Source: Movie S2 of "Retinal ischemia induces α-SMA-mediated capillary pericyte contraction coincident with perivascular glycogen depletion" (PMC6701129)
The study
The authors block the central retinal artery of mice, in some experiments reopen it, and examine the small retinal vessels and the pericytes on their walls, in living animals and in dissected retinas.

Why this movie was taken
It is the pre-ischemia baseline for microvessels, to be compared with movies taken after the artery is reopened. It shows the retina of a living, anaesthetised NG2-DsRed mouse with no occlusion, imaged by adaptive optics scanning light ophthalmoscopy (AOSLO). Red is DsRed in NG2-positive pericytes, mainly their somas; it is a sum of 1000 registered frames, so it is an averaged image laid over the movie. Green is pseudo-colour for blood flow, computed from the motion contrast of moving red blood cells in near-infrared light; it is not a dye or vessel-wall stain, and a vessel without detectable cell movement is not drawn. Single panel, scale bar 10 µm. AOSLO captured at 25 Hz; no clock is printed and the playback speed is not stated. Frames were registered to remove eye-movement, breathing and heartbeat artifacts.

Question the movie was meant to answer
What do blood flow in retinal microvessels and the position of pericytes look like before any occlusion?

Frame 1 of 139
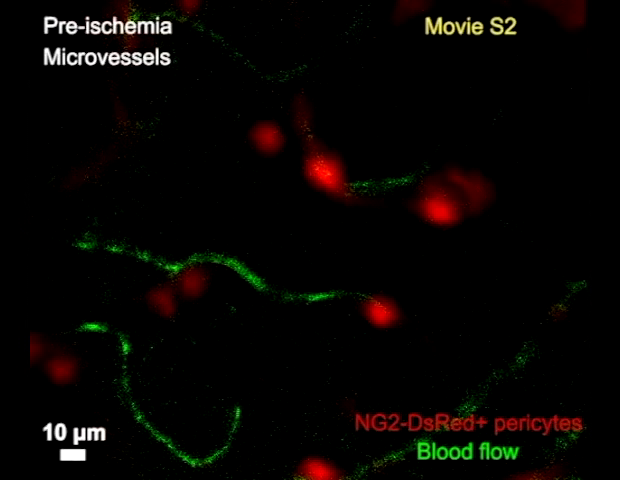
This is the capillary network of a living mouse retina, where red blood cells pass in near single file through tubes about as narrow as themselves to deliver oxygen to neurons. Endothelial cells form the tubes, and pericytes sit on their outer wall, with a bulging soma and thin processes running along the vessel. In other work, pericytes can alter capillary diameter, and ischemia can make them constrict. The study will ask whether flow returns at pericyte sites after the retinal artery is blocked and reopened; this movie supplies the unblocked reference.

At this moment red cells are moving through several capillaries. Motion contrast traces a winding central capillary and a looping one below it, both only a few micrometres wide. Two NG2-DsRed somas lie against or close to the bend of the central capillary, and another sits where its trace ends. Higher up, an elongated pericyte extends along the line of a perfused segment, as expected of a cell wrapped on the wall. The signal is patchy along each vessel, probably from uneven red-cell spacing and depth. Trace ends need not be blockages, since a capillary may leave the focal plane. The averaged DsRed image gives pericyte position, not contraction.

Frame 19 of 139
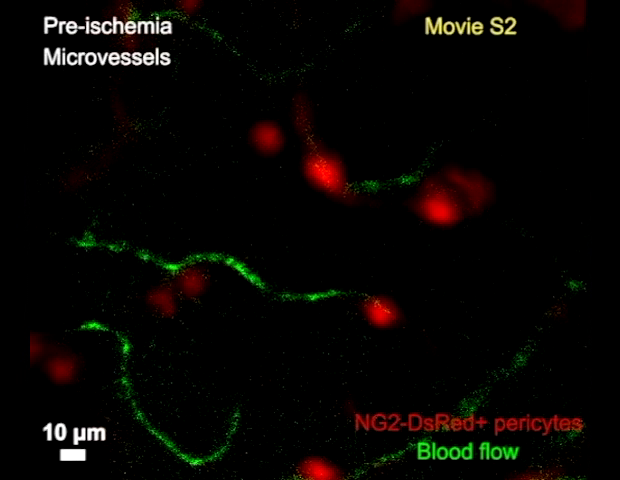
Red cells keep flowing through the same capillaries, with no sustained stop or newly recruited vessel. This is what steady perfusion with an open central retinal artery should look like. The central and looping capillaries stay traced throughout, including where the central one bends past its two neighbouring pericyte somas, so those sites do not stop flow here. Signal flickers from moment to moment: the short first limb of the looping capillary falls to about half around frame 9 and is back by frame 12. That quick return probably reflects the changing number and spacing of red cells, with noise in the motion calculation, rather than a vessel closing and reopening. The central capillary past its kink and the upper segment end the interval somewhat stronger, but whether that lasts cannot yet be judged.

Beside the upper pericyte pair, the trace now runs faintly farther, curving away from the somas. Red cells therefore probably continue beyond the earlier apparent end, which supports the caution that a trace end need not be a blockage. The trace marks where cells move, so its changing width cannot be read as a change in capillary diameter.

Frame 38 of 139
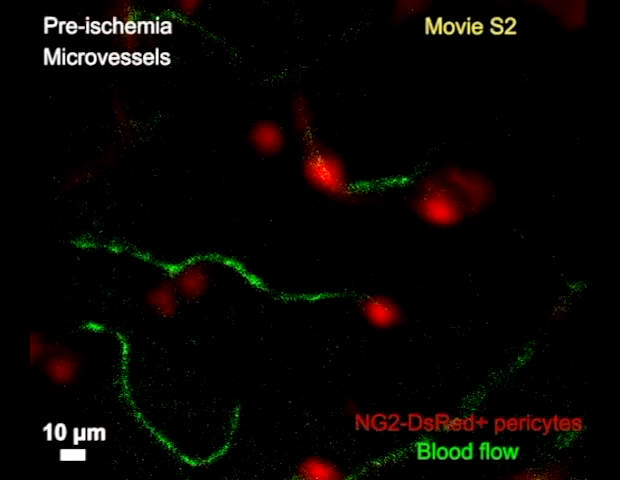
Perfusion stays steady, with no capillary stopping or starting. The useful detail is at the pericytes. Along the upper elongated pericyte, sparse motion signal repeatedly follows the process and overlaps the soma, then joins the stronger trace beyond it. Red cells therefore probably pass along the wall segment this pericyte covers. The trace beyond the soma has more than doubled since the opening frames, and the central capillary and the looping capillary's descending limb have strengthened too. As widely separated vessels rise together and background speckle rises with them, better detection, perhaps from a small focus shift, is likelier than one pericyte relaxing; a real rise in flow is not excluded.

At the far end of the central capillary, weak signal does not stop short of the pericyte but runs on over its soma, toward the middle, so red cells probably pass along the wall there. Whether they continue beyond that cell cannot be seen.

The central capillary also keeps its weak stretch just beyond the bend and a strong patch farther along, both in nearly fixed places. Passing gaps between red cells would be expected to move, so this lasting pattern more likely reflects vessel depth or orientation; my earlier emphasis on cell spacing fits only the flicker. If no branch intervenes, the same flow must cross both stretches, so a dim stretch alone is not evidence of constriction.

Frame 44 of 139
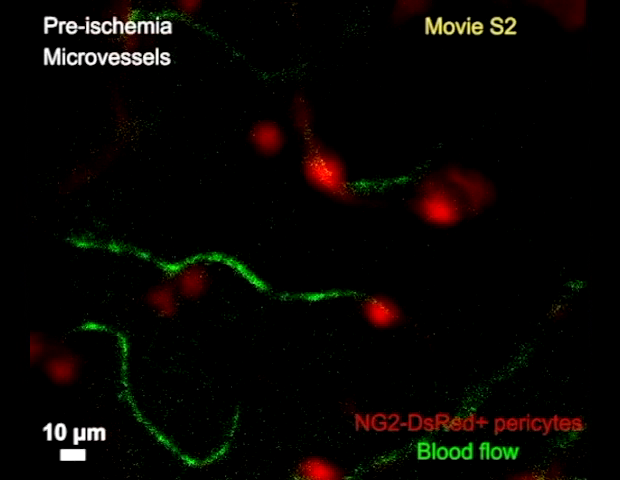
Perfusion is unchanged: red cells keep crossing the same capillaries, and none stalls or newly fills. In the central capillary, the last stretch before the end pericyte was sparse in the previous view and is now a nearly continuous line to the edge of the soma. It fills in and thins between neighbouring frames, so this is probably flicker in red-cell number or motion contrast, not a pericyte relaxing. It does strengthen the reading that cells travel right up to this pericyte. The weak stretch past the bend stays in place, which still fits a fixed effect of depth or orientation.

Far from these, the faint upper capillary can now be followed as a shallow curve linking two pieces that looked almost separate, so they probably belong to one perfused path. A healthy capillary can therefore look interrupted in a single frame, and judging a true stop after reperfusion will need a gap that persists.

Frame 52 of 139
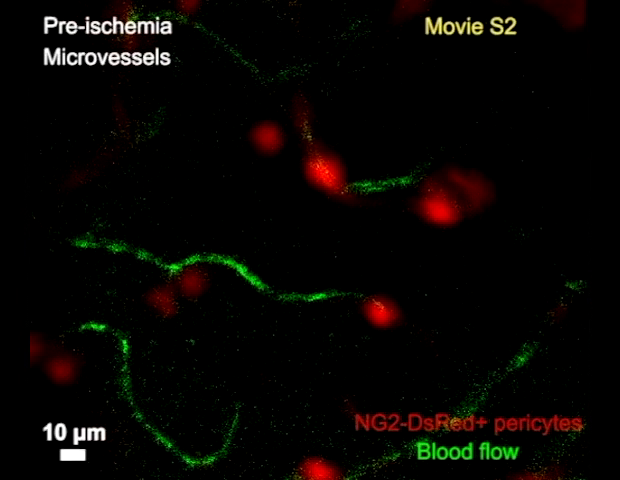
Flow is still steady, with red cells moving through every capillary seen before and no lasting stop. The last stretch before the end pericyte, nearly continuous in the previous view, has thinned to scattered signal again while the strong patch just before it persists. Over the soma itself the motion signal is as clear as at any time so far, so red cells still pass along that wall and the thin stretch is not a stop. The pericyte's averaged image cannot show whether it contracted, but such a quick, uneven reversal fits flicker in cell passage or detection better than a change in vessel tone.

A longer, fainter vessel on the far side of the field, leading away from the pericyte at the lower edge, is also perfused. Its trace is broad and diffuse, probably because it lies out of focus, so its width says little about its calibre. One patch along it is now brighter, but the patch varies between neighbouring frames and does not travel steadily along the vessel, so it cannot be read as a surge of flow. Healthy baseline flow thus includes local, reversible changes in signal beside pericytes and away from them.

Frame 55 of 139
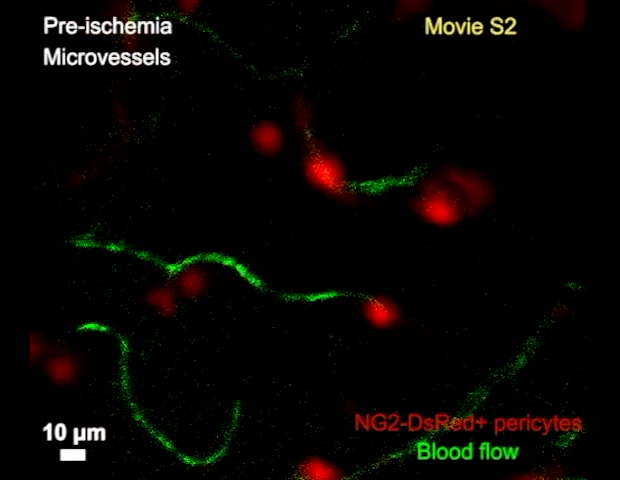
Perfusion stays steady: red cells cross the same capillaries, and none stops or newly fills. The clearest fluctuation is beside the elongated upper pericyte, where the segment leaving its soma first weakens, then returns as a fuller, brighter band. Motion signal persists over the soma and process throughout, so the dip is not a lasting stop at this pericyte. It more likely reflects the number of cells passing, or their detection, than a change in wall tone, and the broader band does not show dilation.

In the central capillary, the sparse stretch becomes clearer again and curves onto the end pericyte's soma. Red cells therefore probably travel along the wall beside this soma, perhaps before the vessel leaves the focal plane. Which way they travel is not shown, because individual cells cannot be followed from one flow image to the next. The bright patch on the far vessel has faded, which supports reading it as transient signal.

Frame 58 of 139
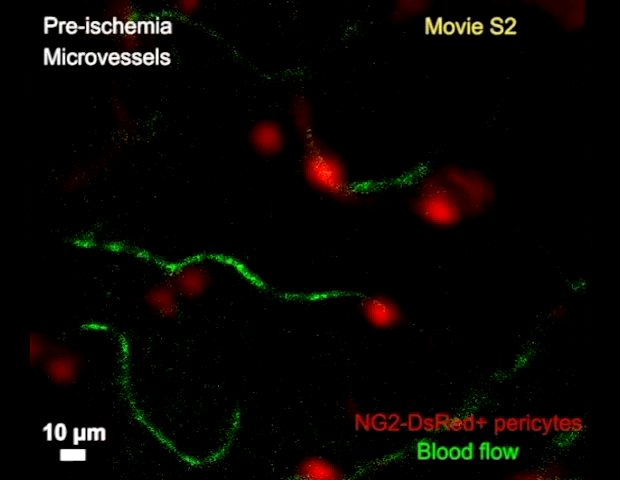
Perfusion is still steady: red cells cross every capillary followed so far, and none stops or newly fills. The flow image barely changes for most of this interval and then switches throughout the field in the last frame. The movie therefore probably holds each motion calculation for several frames, so persistence across a few neighbouring frames is not independent evidence of a lasting state.

In the new sample, red-cell signal reaches the end pericyte as a thin, more continuous line, while the strong patch before it becomes slimmer. Beside the elongated upper pericyte, the fuller band has thinned again but still starts at the soma and runs on toward the neighbouring pericyte pair. Gains and losses in different capillaries at the same step fit sampling of passing cells better than pericytes changing tone. The weak stretch past the central bend survives the switch, which supports a fixed cause such as depth or orientation.

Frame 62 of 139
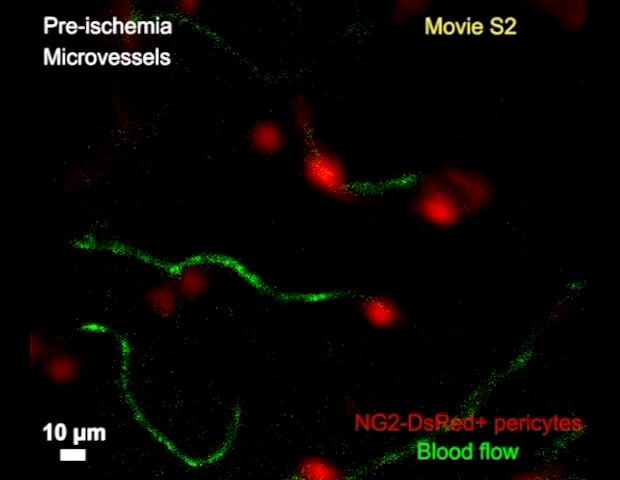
Perfusion remains steady: red cells cross the same capillaries, with no lasting stop and no newly filled vessel. In the central capillary, the weak stretch past the bend now carries sparse signal that nearly joins the brighter segments on either side, as clearly as at any time so far. This supports one continuous stream through a poorly detected stretch rather than a narrowing that holds cells back. On the other side of the bend, signal clumps sit where they have sat since the start. A train of cells would have moved on, so these clumps more likely mark where the vessel is best detected.

Motion signal still runs along the process of the elongated upper pericyte, while the line to the end pericyte thins again. The far vessel is easier to follow at the same time. Such mixed changes fit varying detection or cell passage better than coordinated pericyte tone. Each flow image is held for one to three frames, with a blend of two neighbouring images about every tenth frame, so this interval holds only three independent looks at the flow.

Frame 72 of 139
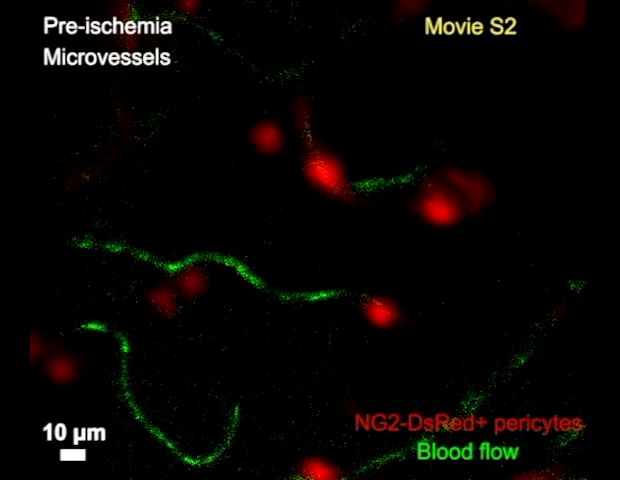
Perfusion stays steady, with red cells passing through every capillary followed so far and none stopping or newly filling. The looping capillary offers a useful comparison, because no NG2-DsRed soma sits on its traced course. Even so, it keeps a weak stretch where it turns into its descending limb, and the tip of its rising limb fades and then recovers. Weak or flickering signal therefore occurs without a pericyte soma beside it, which argues against reading every dim stretch as a pericyte squeezing the vessel. Thin pericyte processes could still be present but too faint to see in the averaged image.

The central capillary stays strongly traced through the kink beside its two pericyte somas, while the weak stretch past the bend separates slightly again. Pericyte proximity and weak flow signal are thus not matched in this small healthy sample.

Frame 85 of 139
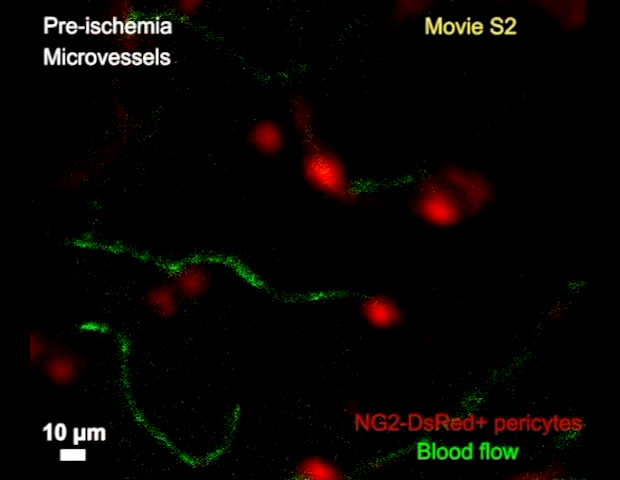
Perfusion stays steady, with red cells moving through every capillary followed so far. The main change is a shared fading. The segment beyond the elongated upper pericyte is about a third weaker than in frames 34-69, and the central capillary's bend and clumped stretch, the looping capillary's descending limb and the far vessel are weaker too. Signal at the kink beside the two pericyte somas has softened with them. The earlier rise in these stretches has therefore largely reversed. Background speckle falls at the same time, and the short first limb of the looping capillary does not, so a change in detection, perhaps focus, explains the pattern better than constriction at one pericyte. A modest fall in flow through part of the network is not excluded. The line to the end pericyte is clear in places within the interval and thin now, but it still reaches the soma.

At the central capillary's opposite end, a faint side stub rises from the trace, with a few specks above it. It has been visible on and off since the first frame, so it is not newly opened flow. Capillaries form a branching mesh, so it is probably a junction with a poorly detected or lightly trafficked side branch, though a vessel crossing at another depth could look the same.

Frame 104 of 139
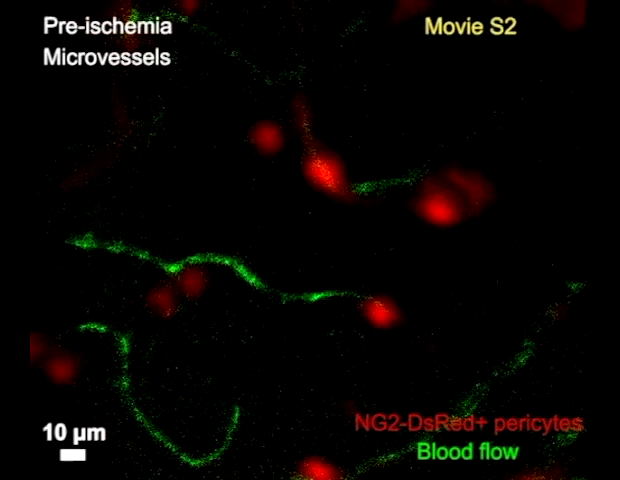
Perfusion stays steady: red cells keep crossing every capillary followed so far, and none stops or newly fills. At the kink beside the two pericyte somas, the softened signal has recovered and the line around the bend is strong again, so that dip was reversible and gives no sign of lasting constriction there. The far vessel is also easier to follow, while the segment beyond the elongated upper pericyte stays as weak as before. The weak stretch past the central bend is, if anything, emptier. As flow on both sides of that stretch stays well traced, the gap still fits poor detection better than blocked flow.

In the looping capillary, a little signal crosses the turn into the descending limb, less than in frames 44-55. Red cells therefore probably pass through that turn too, with no pericyte soma on it.

The possible side branch is reduced to a short stub on the central capillary, with no specks above background beyond it. A junction remains plausible, but sustained flow along a branch is not shown.

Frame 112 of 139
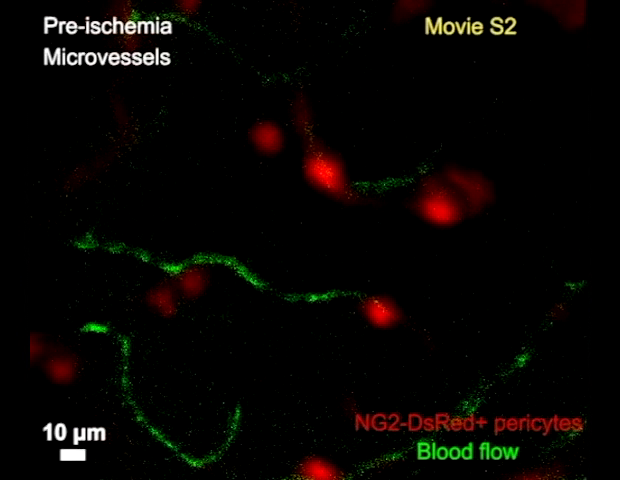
Perfusion stays steady, with red cells still crossing every capillary followed so far and none stopping or newly filling. In the looping capillary, the short limb before the turn brightens early, dips and is strong again now, while signal at the start of the descending limb is thinner than at the beginning. If this is one unbranched tube, both limbs must carry the same flow over time, so their failure to change together shows that signal strength is not a direct measure of how many cells pass. Vessel depth, orientation and detection probably contribute, and no pericyte soma sits at this turn.

The segment beyond the elongated upper pericyte is softer, yet faint signal again curves away beside the pericyte pair. Its return along the path seen earlier strengthens the case that the capillary continues there, intermittently detected. The kink beside the two central pericyte somas softens slightly but remains traced throughout, giving no sign of a local stop.

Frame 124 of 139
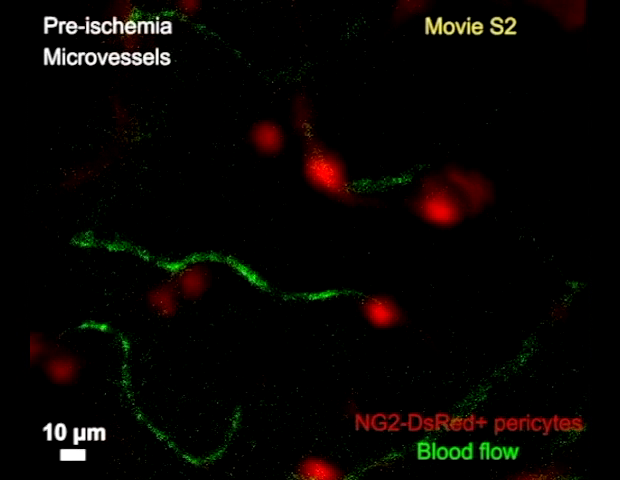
Perfusion stays steady: red cells keep crossing every capillary followed so far, with no lasting stop and no newly filled vessel. In the looping capillary, the contrast between limbs briefly reverses. The descending limb fills in as the short limb before the turn dims, then it thins again. With no pericyte soma at this turn, such independent flicker in two parts of one tube fits varying cell passage or detection rather than a local squeeze.

In the central capillary, the segment leaving the bend ends brighter, and thin signal again nearly bridges the weak stretch beyond it, as it has at several earlier moments. Red cells therefore probably do cross that stretch. The line past the two pericyte somas and on to the end pericyte also stays traced. The far vessel loses its bright patch and evens out, while the faint curve beside the upper pericyte pair shortens. Within this interval the fluctuations share no common direction that would suggest a network-wide change in flow.

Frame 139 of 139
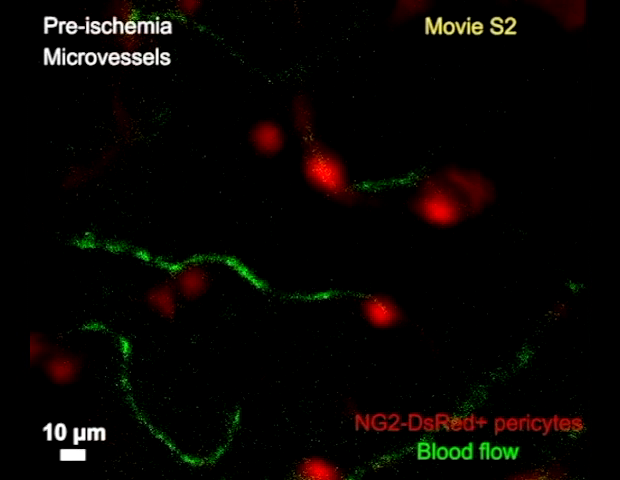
Perfusion holds to the end of the movie: red cells still cross every capillary followed, and none stops or newly fills. The clearest change is in the looping capillary. The short limb before the turn fades step by step from about frame 128 and ends at a little over half of its brightness there. A brief dip of similar depth near frame 9 recovered at once, but this one has not recovered when the movie stops. Cells still move through the limb, and the start of the descending limb brightens only in the last frame, so this is neither a stop nor a steady exchange between limbs. No soma lies on the limb, but a faint tail of it leads toward pericytes at the field edge. Fewer cells passing, a focus shift or a change in tone outside the view could all explain it.

Over the end pericyte's soma the motion signal becomes very sparse at frames 135-138 and then returns, so the gap there was brief. The weak stretch past the central bend has thinned again, with flow still traced on both sides.

The healthy baseline is therefore sustained flow beside and past pericyte somas, with flicker, slower drifts in signal and a few fixed weak stretches. After reperfusion, a persistent loss of flow in a previously traced segment would be meaningful; a brief gap or partial dimming would not. Because the pericyte image is averaged and the flow signal does not measure calibre, this movie cannot exclude small changes in pericyte tone.

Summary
Retinal capillaries carry red blood cells close to neurons through endothelial tubes, with pericytes on the outer wall. In this unblocked retina, flow persisted from frame 1 to frame 139; without a clock or stated playback speed, I can time events only by frame. The movie holds about 70 distinct flow images, each shown for one to three frames. The central capillary stayed traced through its kink beside two NG2-DsRed somas; signal there softened by frame 85 and recovered by frame 104. Its last stretch toward the end pericyte flickered, filling in at frame 44 and thinning at frame 52, but sparse signal ran onto that soma in nearly every flow image. Signal also followed the upper elongated pericyte's process and soma throughout. A weak stretch past the central bend persisted and nearly bridged repeatedly (for example frames 44, 62 and 125). Beneath the flicker, signal in several distant stretches rose together from frames 1–14 to 34–69, about doubling beyond the elongated pericyte, then fell by frames 75–105. Late on (frames 128–139), the looping capillary's short first limb faded without recovering before the end. Most changes were reversible and probably reflect cell passage or detection.

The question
The movie partly answers the question. Before occlusion, red cells move throughout in several capillaries, including beside pericyte somas: past the central pair, along the upper elongated cell and onto the end pericyte's soma. No followed capillary shows a lasting stop, and dim stretches also occur without a visible soma, so neither a soma nor a brief gap marks obstruction here. In the paper's movies taken after the artery was reopened, the same kind of display draws no coherent vessel in one field (Movie S3) and weak, interrupted traces in another (Movie S4), so continuous traces like those here are not produced by background noise. Those are different fields, not the same vessels followed over time. Pericyte positions come from an averaged image, so their apparent stillness is not evidence of unchanging tone. Calibre, flow direction, cell speed and some vessel connections remain unresolved, and this is one small field.

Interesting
1. Some somas, including the round one beside the upper elongated pericyte, have no clear traced capillary. They could sit on vessels at another depth, on capillaries carrying plasma but few red cells, or on a stalled capillary; in other healthy mouse retinas, stalls were rare and always reperfused [PMC8842443]. Their lack of trace is fairly clear; the cause is uncertain. Focusing through depth with a plasma dye, then staining vessel walls in the same retina, would separate these.

2. Signal in several stretches rose and fell slowly together, while the looping capillary's first limb and the central capillary's strong patch changed little. Background speckle followed the same course, so detection or focus is the likelier cause, but a modest change in perfusion is possible. The drift is clear; the cause is not. Cell counts by line scan with a focus reference would decide.

3. The looping capillary's short first limb faded steadily over frames 128–139. Its signal was not reliably linked to that at the start of the next limb over the whole movie, so this is not an established exchange between limbs. Fewer cells, depth, or tone at pericytes near the field edge could explain it. A longer recording with cell counts in both limbs and calibre measurement would test this.

4. A small stub at the far end of the central capillary appeared on and off from frame 1, more clearly in the first half. It could be a junction whose side branch receives red cells intermittently. My confidence is low, because a crossing vessel would look similar. Depth imaging and counting individual cells at the junction would test this.

